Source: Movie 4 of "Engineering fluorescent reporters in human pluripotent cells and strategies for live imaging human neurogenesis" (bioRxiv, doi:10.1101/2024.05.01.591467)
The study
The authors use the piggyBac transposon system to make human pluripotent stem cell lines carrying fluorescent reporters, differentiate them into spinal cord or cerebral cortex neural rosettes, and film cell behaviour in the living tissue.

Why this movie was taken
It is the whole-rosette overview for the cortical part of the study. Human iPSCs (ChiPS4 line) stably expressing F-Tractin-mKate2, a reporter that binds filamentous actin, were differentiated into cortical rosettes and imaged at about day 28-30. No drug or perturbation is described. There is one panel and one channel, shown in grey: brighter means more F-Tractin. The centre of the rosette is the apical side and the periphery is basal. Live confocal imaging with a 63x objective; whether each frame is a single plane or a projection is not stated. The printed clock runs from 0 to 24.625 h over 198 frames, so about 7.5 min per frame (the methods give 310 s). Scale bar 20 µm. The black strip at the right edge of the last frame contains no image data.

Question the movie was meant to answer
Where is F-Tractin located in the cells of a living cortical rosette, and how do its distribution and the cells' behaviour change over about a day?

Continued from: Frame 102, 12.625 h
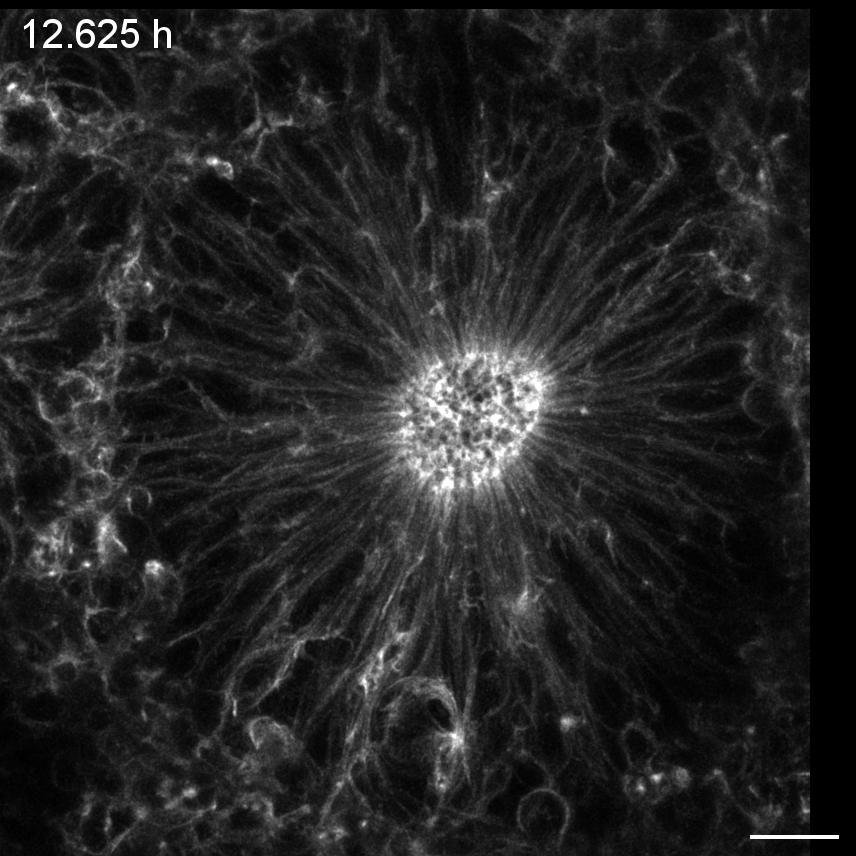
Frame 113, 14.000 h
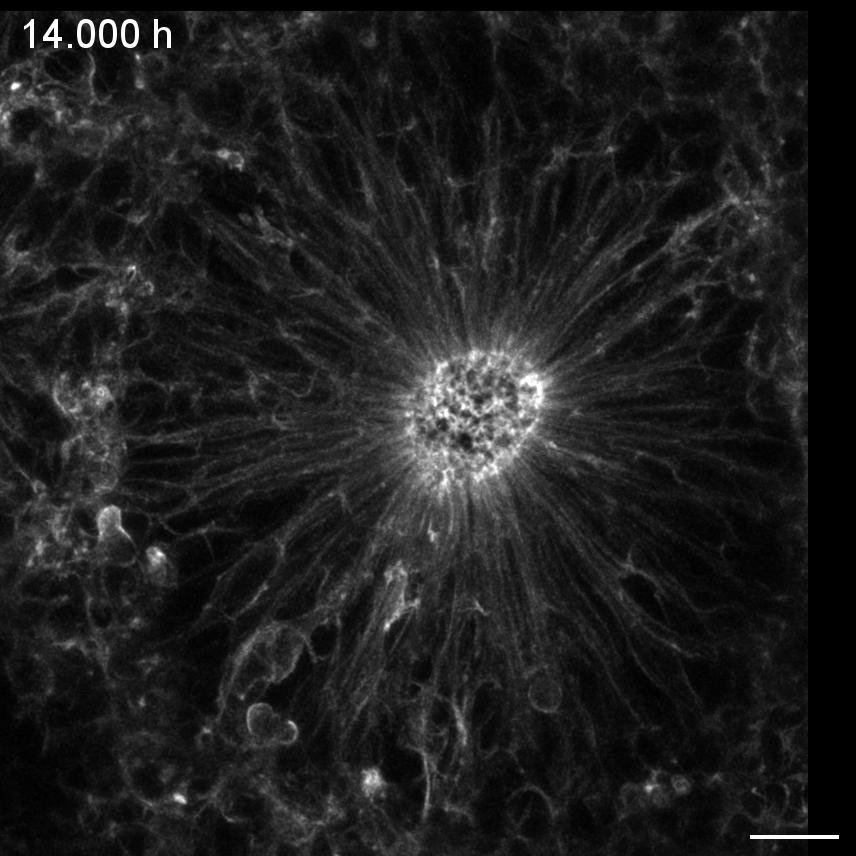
The basal cells diverge in shape this interval while the apical actin mesh stays intact. The giant-blebbing cell gathers actin into a bright apical-facing cap by 12.875 h, collapses to a tangle by 13.125 h and shows no comparable reinflation by 14.0 h. It may have paused, or moved out of focus. Beside it, the actin-rich process is about 40 µm long and fairly smooth at 13.5 h, gains bright nodes by 13.75 h, and by 14.0 h only a compact, more apical segment remains, suggesting contraction and retraction.

A neighbouring branched, spindle-shaped cell loses most side branches and widens into an ovoid by 14.0 h, perhaps a pause in migration or early rounding for a basal division. Another cell stays two-lobed from 12.875 to 14.0 h without separating; that is long for cytokinesis, so paired blebs seem likelier.

No clear mitotic-like sphere appears beside the lumen at the sampled times. One mesh opening widens around 13.25–13.5 h and closes by 13.75 h, so an endfoot can probably expand transiently without disrupting its neighbours.

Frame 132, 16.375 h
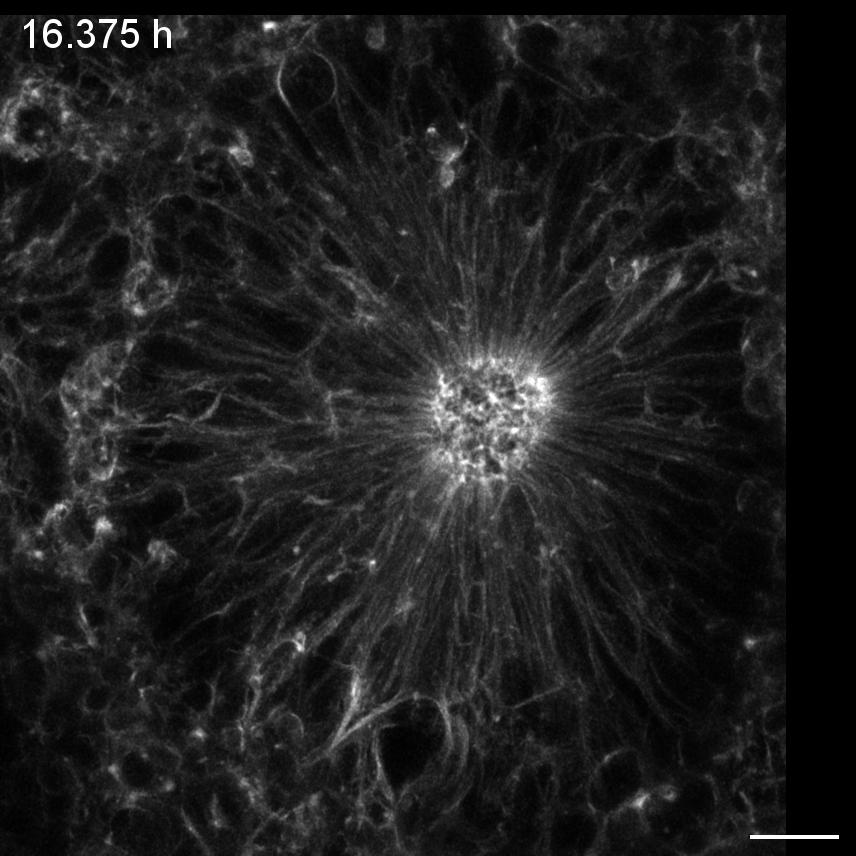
The rosette resumes its bouts of apical rounding. A smooth sphere about 14 µm across lies against the mesh from 14.875 to 15.125 h with bright actin on its basal side, shrinks to about 10 µm at 15.25 h and is gone at 15.375 h. A darker one on another side rounds up by 15.5 h, shrinks slowly under a basal actin tangle and is lost by 16.125 h. A third, dim ovoid narrows against the opposite edge from 15.625 to 16.25 h. No daughters are resolved in any of them, and the second stays at about 40% of the surrounding brightness, so swellings are mixed in with possible mitoses. The mesh stays continuous but is about 28 µm wide, against 35 µm at the start, with most of the loss after 14 h. The spacing of its openings is unchanged, which favours fewer endfeet in the plane over constriction of each one.

Basally, the widened branched cell does not visibly divide: actin gathers at its basal end by 15.25 h, becomes a spiky tuft, then thins into processes. Resumed protrusion now looks likelier than mitotic rounding. The two-lobed cell never separates and later shows a single crescent, favouring blebs.

Elsewhere, actin bundles bow around a very dark space about 20 µm long from 15.5 to 16.375 h, at the site of the earlier giant spheres. A giant bleb probably displaces neighbouring processes, but a fluid-filled gap is possible.

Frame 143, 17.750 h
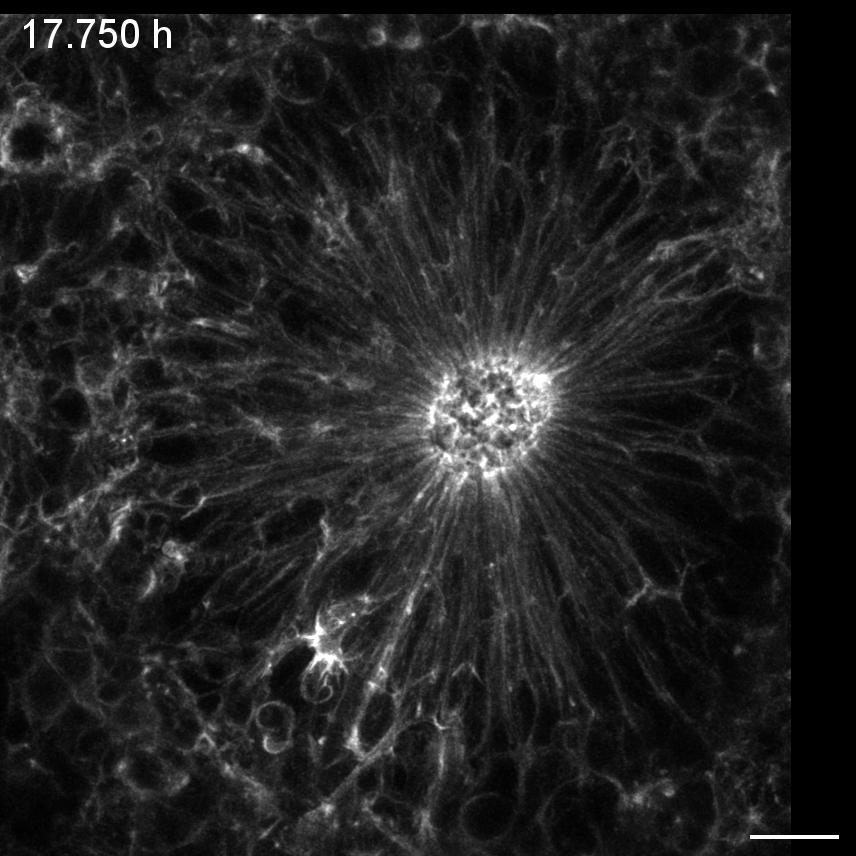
A basal-moving cell with a strikingly contractile cortex emerges among the progenitor processes. A tight cluster of F-Tractin-rich knobs appears at 17.25 h. By 17.5 h a bright node joins a tapering apical-facing body to a rounded basal swelling, and by 17.75 h the node is a starburst whose filaments curl around a small sphere. The node moves about 14 µm basally in half an hour. Actomyosin contraction there probably squeezes cytoplasm into the basal bleb, as in a delaminating newborn neuron or translocating basal progenitor. Apoptotic blebbing is also possible, and apical detachment is not visible.

Nearby, a rounded cell becomes heart-shaped at 17.0 h and two-lobed by 17.25 h. The lobes shrink unequally while still touching, which favours blebs over division.

The very dark basal space lasts until 17.5 h and is gone by 17.75 h without visible rim thickening, so a fluid-filled gap or loss of focus now looks likelier than a retracting bleb. The apical mesh stays near 28 µm wide, with no further narrowing.

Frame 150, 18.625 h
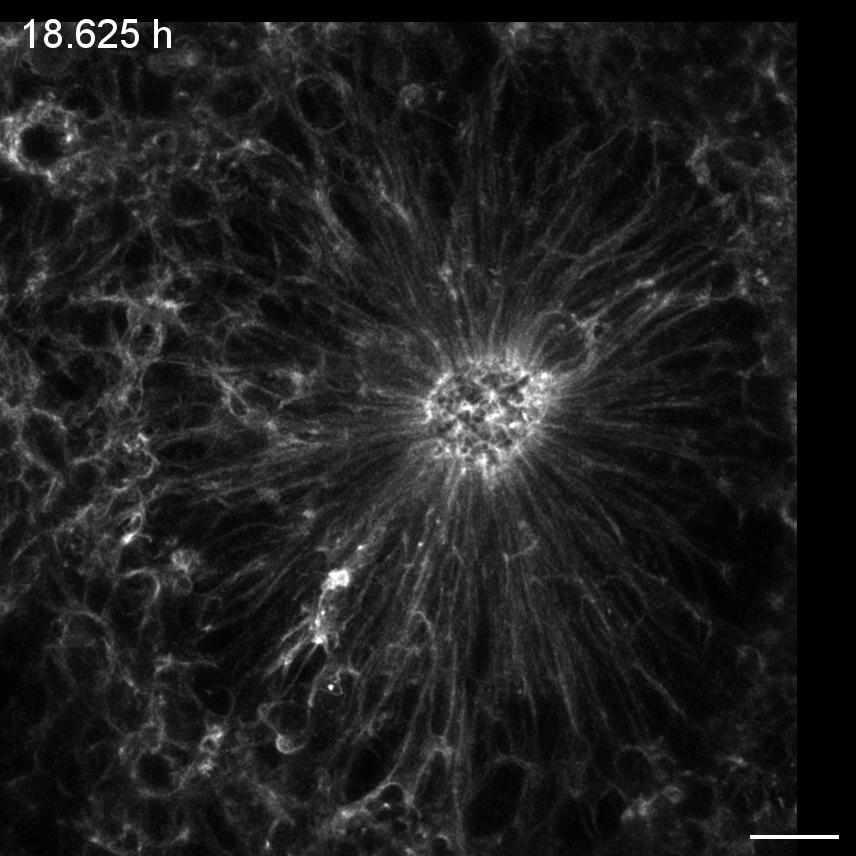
The strongly contractile cell reverses its apparent direction, so my basal-moving label at 17.750 h was premature. Its F-Tractin-rich node spreads at 17.875 h, and by 18.25 h most actin has gathered into a dense, apical-facing knot, leaving fine branches and a small basal sphere behind. By 18.625 h the knot lies about 16 µm apical to the earlier node, a second cluster remains between, and the basal sphere has collapsed to a ragged remnant with a bright speck. Contraction probably shifted along the cell, withdrawing its basal bleb. Shifting actin need not mean the whole cell moved. The separate clumps also keep apoptotic fragmentation plausible.

The neighbouring two-lobed cell re-expands into a heart shape by 18.375 h without separating, further favouring blebs over cytokinesis.

Beside the unchanged apical mesh, a thin-rimmed rounded body emerges by 18.5 h and is about 13 µm across at 18.625 h, possibly another progenitor rounding for mitosis.

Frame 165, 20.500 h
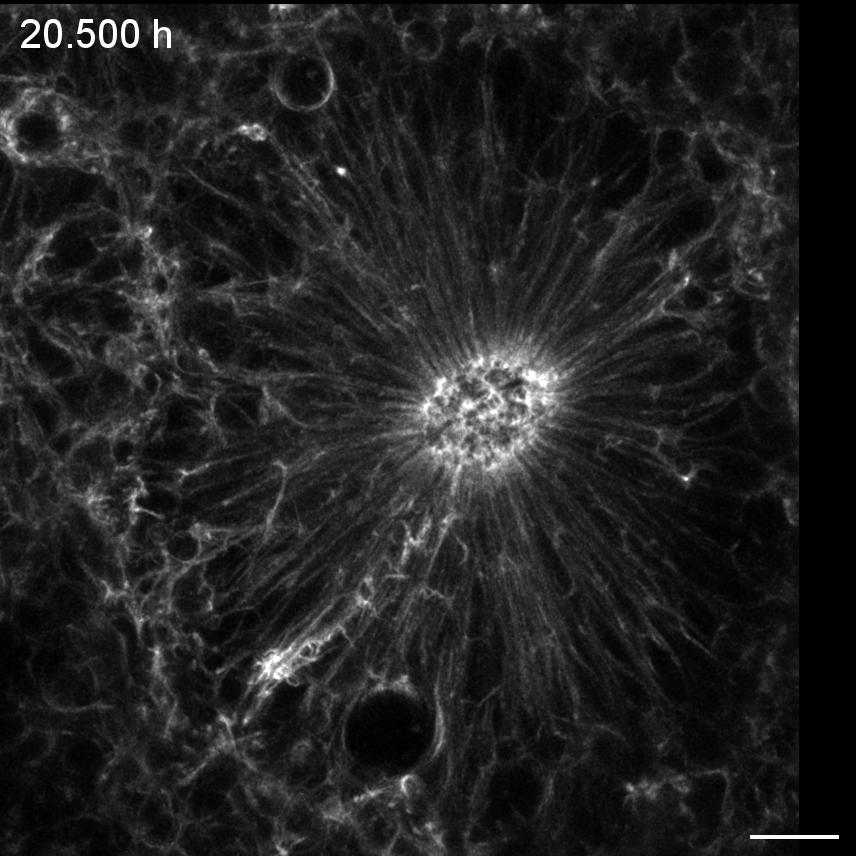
The rounded body beside the mesh divides. Its bright basal process indents it at 18.75 h, and at 18.875 h two bodies sit side by side against the mesh, flanking that process, before fading into radial processes by 19.25 h. Cleavage therefore ran along the apicobasal axis, as is usual for apical progenitors. A second body on another side darkens at 19.0 h, shrinks by 19.375 h and collapses into actin strands by 19.625 h without daughters, more like a swelling. The mesh itself stays intact, about 30 µm wide.

The strongly contractile cell pulls itself back into one elongated body and shifts its actin basally again, which weakens the apoptotic-fragmentation reading in my last note. Its F-Tractin clumps join by 19.0 h, thin to a slender, spiky strand at 19.25 h, then thicken by 19.5 h. At 20.5 h the brightest region lies about 24 µm basal to the earlier knot, with an intermittent line of spiky nodes continuing almost to the mesh. This fits a migrating neuron or basal progenitor hauling its contents forward, though the apical nodes may belong to another cell. The bright speck from its old basal sphere lies inside a rounded outline from 19.0 h, so that compartment apparently re-expanded.

Farther basally, a very dark oval opens by 19.5 h and is a sphere about 20 µm across at 20.5 h, with actin densest on its apical-facing side. It contains almost no reporter, so a fluid-filled space is as likely as a giant bleb.

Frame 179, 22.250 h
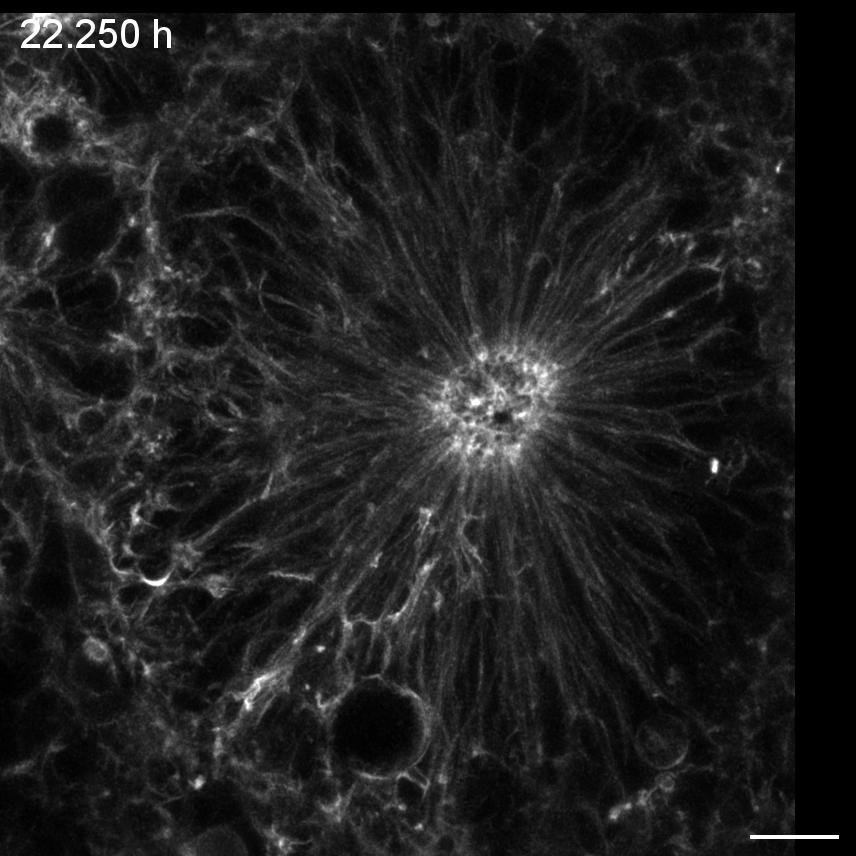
The strongly contractile cell draws its F-Tractin-rich portion into one compact, basally placed strand, which supports migration, but withdrawal of an apical trailing process is not shown. The spiky nodes between it and the mesh separate from it by about 21.0 h. From 21.25 h they are a branched process that keeps changing shape, and a bright branch still occupies that path at 22.25 h. They therefore probably belong to another cell. The strand itself thins by 22.0 h, and at 22.25 h a dimmer, spiky remnant lies a few micrometres farther from the mesh than at 20.5 h. The cell may be relaxing or leaving focus.

The very dark basal sphere shrinks and gains F-Tractin haze and inner arcs at 21.625–22.0 h, then clears to about 21 µm by 22.25 h. Partial retraction and reinflation would explain this, but focus could too. Nearer the neighbouring rosette, a branched process gathers actin into an arch, then an intense crescent around a small ring by 22.0 h, probably localised cortical contraction.

A rounded outline with a bright basal actin node leans on the mesh from 20.875 h and holds a dark body about 11 µm across at 21.375 h. At 21.5 h two outlines lie there, one at the mesh and one more basal. This is another possible mitosis, but the two are not clearly sisters. The mesh stays about 29 µm wide.

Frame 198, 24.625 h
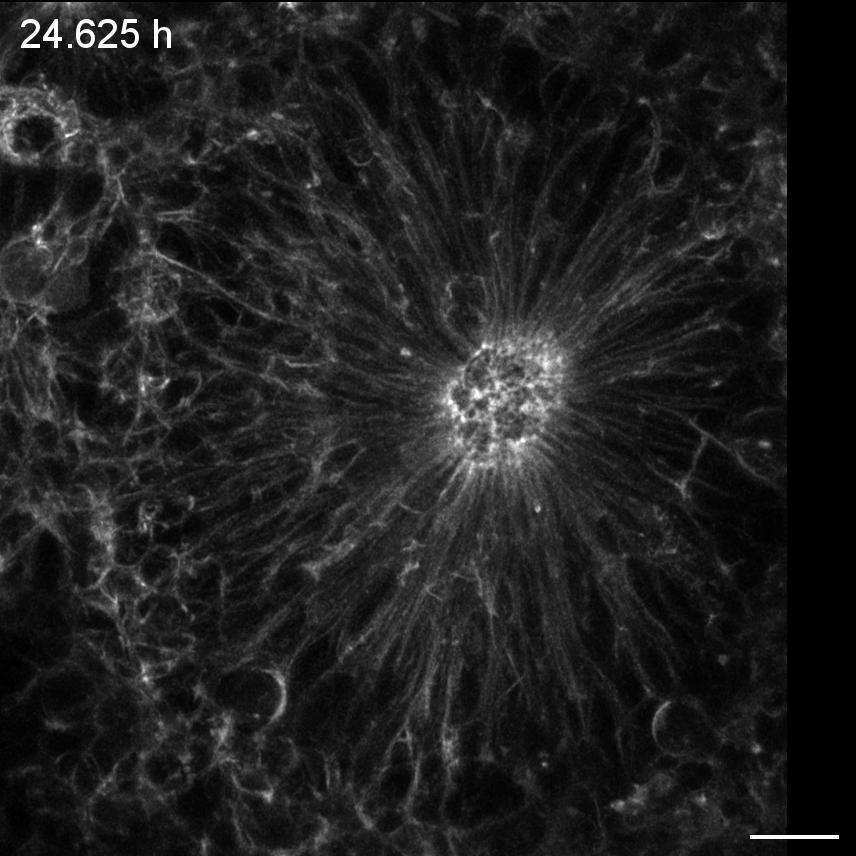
The rosette ends the day with its progenitors still anchored around a junctional actin mesh about 28 µm wide, while basal cells keep contracting and changing shape. Beside the mesh, a sphere about 13 µm across is present from 22.5 to 22.75 h and narrows at 22.875 h. At 23.0 h two bodies lie against the mesh on either side of an apicobasal line, a probable sister pair. Another body there is dark at 24.375 h and turns angular, with actin-rich corners, at 24.5 h, more like a collapsing swelling.

The dark giant sphere acquires internal F-Tractin filaments and nested rim arcs at 23.0 h and is gone by 23.5 h. Cortex building followed by closure would explain this, though focus could contribute.

Beside it, where the strongly contractile cell lay, actin arches over a rounded body at 22.5–22.75 h and then becomes a dense strand about 32 µm long by 23.5 h. A bright speck inside the rounded body shows that it is the same sphere, about 14 µm across, seen clearly at 23.625–24.0 h. The sphere therefore formed before the strand thinned, rather than being pushed out by its final contraction. Its crescent lies next to the strand at first and faces apically by 24.375 h. Another rounded basal cell, present since 22.25 h, carries a crescent that appears at different points of its rim and is on the apical-facing side by 24.25 h, without division. Both suggest that cortical contraction can shift around a cell.

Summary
The rosette behaves as a polarised neuroepithelium: its progenitors keep their apical endfeet joined by actin belts while individual cells reshape around that anchor. The F-Tractin-rich apical mesh persists for 24.625 h, narrowing from about 35 µm to 28 µm, with the fastest loss between about 14 and 17 h.

Beside it, two kinds of rounded body come and go, usually within an hour. Some are progenitors in mitosis: a cell 14–15 µm across rounds up with reporter haze inside and an actin-rich basal process, then two daughters appear side by side along the mesh (7.125, 9.0 and 18.875 h, probably also 23.0 h). In these, cleavage runs along the apicobasal axis. One hazy cell rounds without a resolved pair (2.75–3.375 h). Others are darker, shrink and collapse into actin strands without daughters (0.5–1.125, 11.0–12.0 and 15.5–16.125 h). These may be transient swellings or weakly expressing cells.

Basally, cells inflate spheres, gain actin caps and collapse. Giant spheres more than 20 µm across, almost empty of reporter, recur near one site (about 6.25, 10.625, 16.5 and 20.5 h) and last roughly one to three hours. From 17.25 h one strongly contractile cell shifts its actin basally, apically and basally again. It is probably migrating, but detachment was not seen and death is not excluded.

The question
The movie answers the localisation question clearly at tissue level. F-Tractin is most concentrated in the apical mesh, fainter along radial cell outlines, and locally intense in basal caps, nodes and branched processes (0.000, 5.375, 11.250, 17.750 and 24.625 h). It also marks the basal process and cleavage plane of dividing progenitors (7.0–7.25, 8.875–9.0 and 18.75–18.875 h). This pattern lasts all day, although the mesh narrows.

It answers the behaviour question in part. Apical division is resolved in several cells, and actin redistributes within minutes in basal cells (9.625–11.5 and 17.25–22.25 h). Nuclear movement, apical detachment and the identity of basal cells remain inferred, because nuclei and cell types are unlabelled and cells may leave focus.

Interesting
1. The giant basal spheres are darker inside than any rounded cell and last far longer than ordinary blebs, which retract within a few minutes (PMC4632591). They may be fluid-filled spaces or vacuoles that actomyosin closes, rather than blebs. Caps often face the rosette centre (0.000, 2.875 and 24.625 h), but some sit to the side (20.5 h) and crescents can shift around a cell (22.25–24.625 h). Confidence in the emptiness is high, in its cause low. Use membrane and fluid-phase dyes, image and inhibit myosin II, and check caspase activity.

2. The apical mesh narrows by about 20%, while the spacing of its openings stays near 3.5 µm and their number falls roughly with its area. That favours fewer endfeet in the plane, by endfoot loss or a focal shift through a curved lumen, over constriction of every endfoot. Confidence in the biology is low. Count and measure ZO-1-outlined endfeet in z-stacks over time.

3. The contractile cell's actin reverses direction, perhaps because the cell switches its contractile end before moving basally. Confidence is moderate for the reversal, low for the cell's identity. Sparse labelling with nuclear, centrosome and TBR2 or doublecortin reporters would separate translocation from actin redistribution or death.

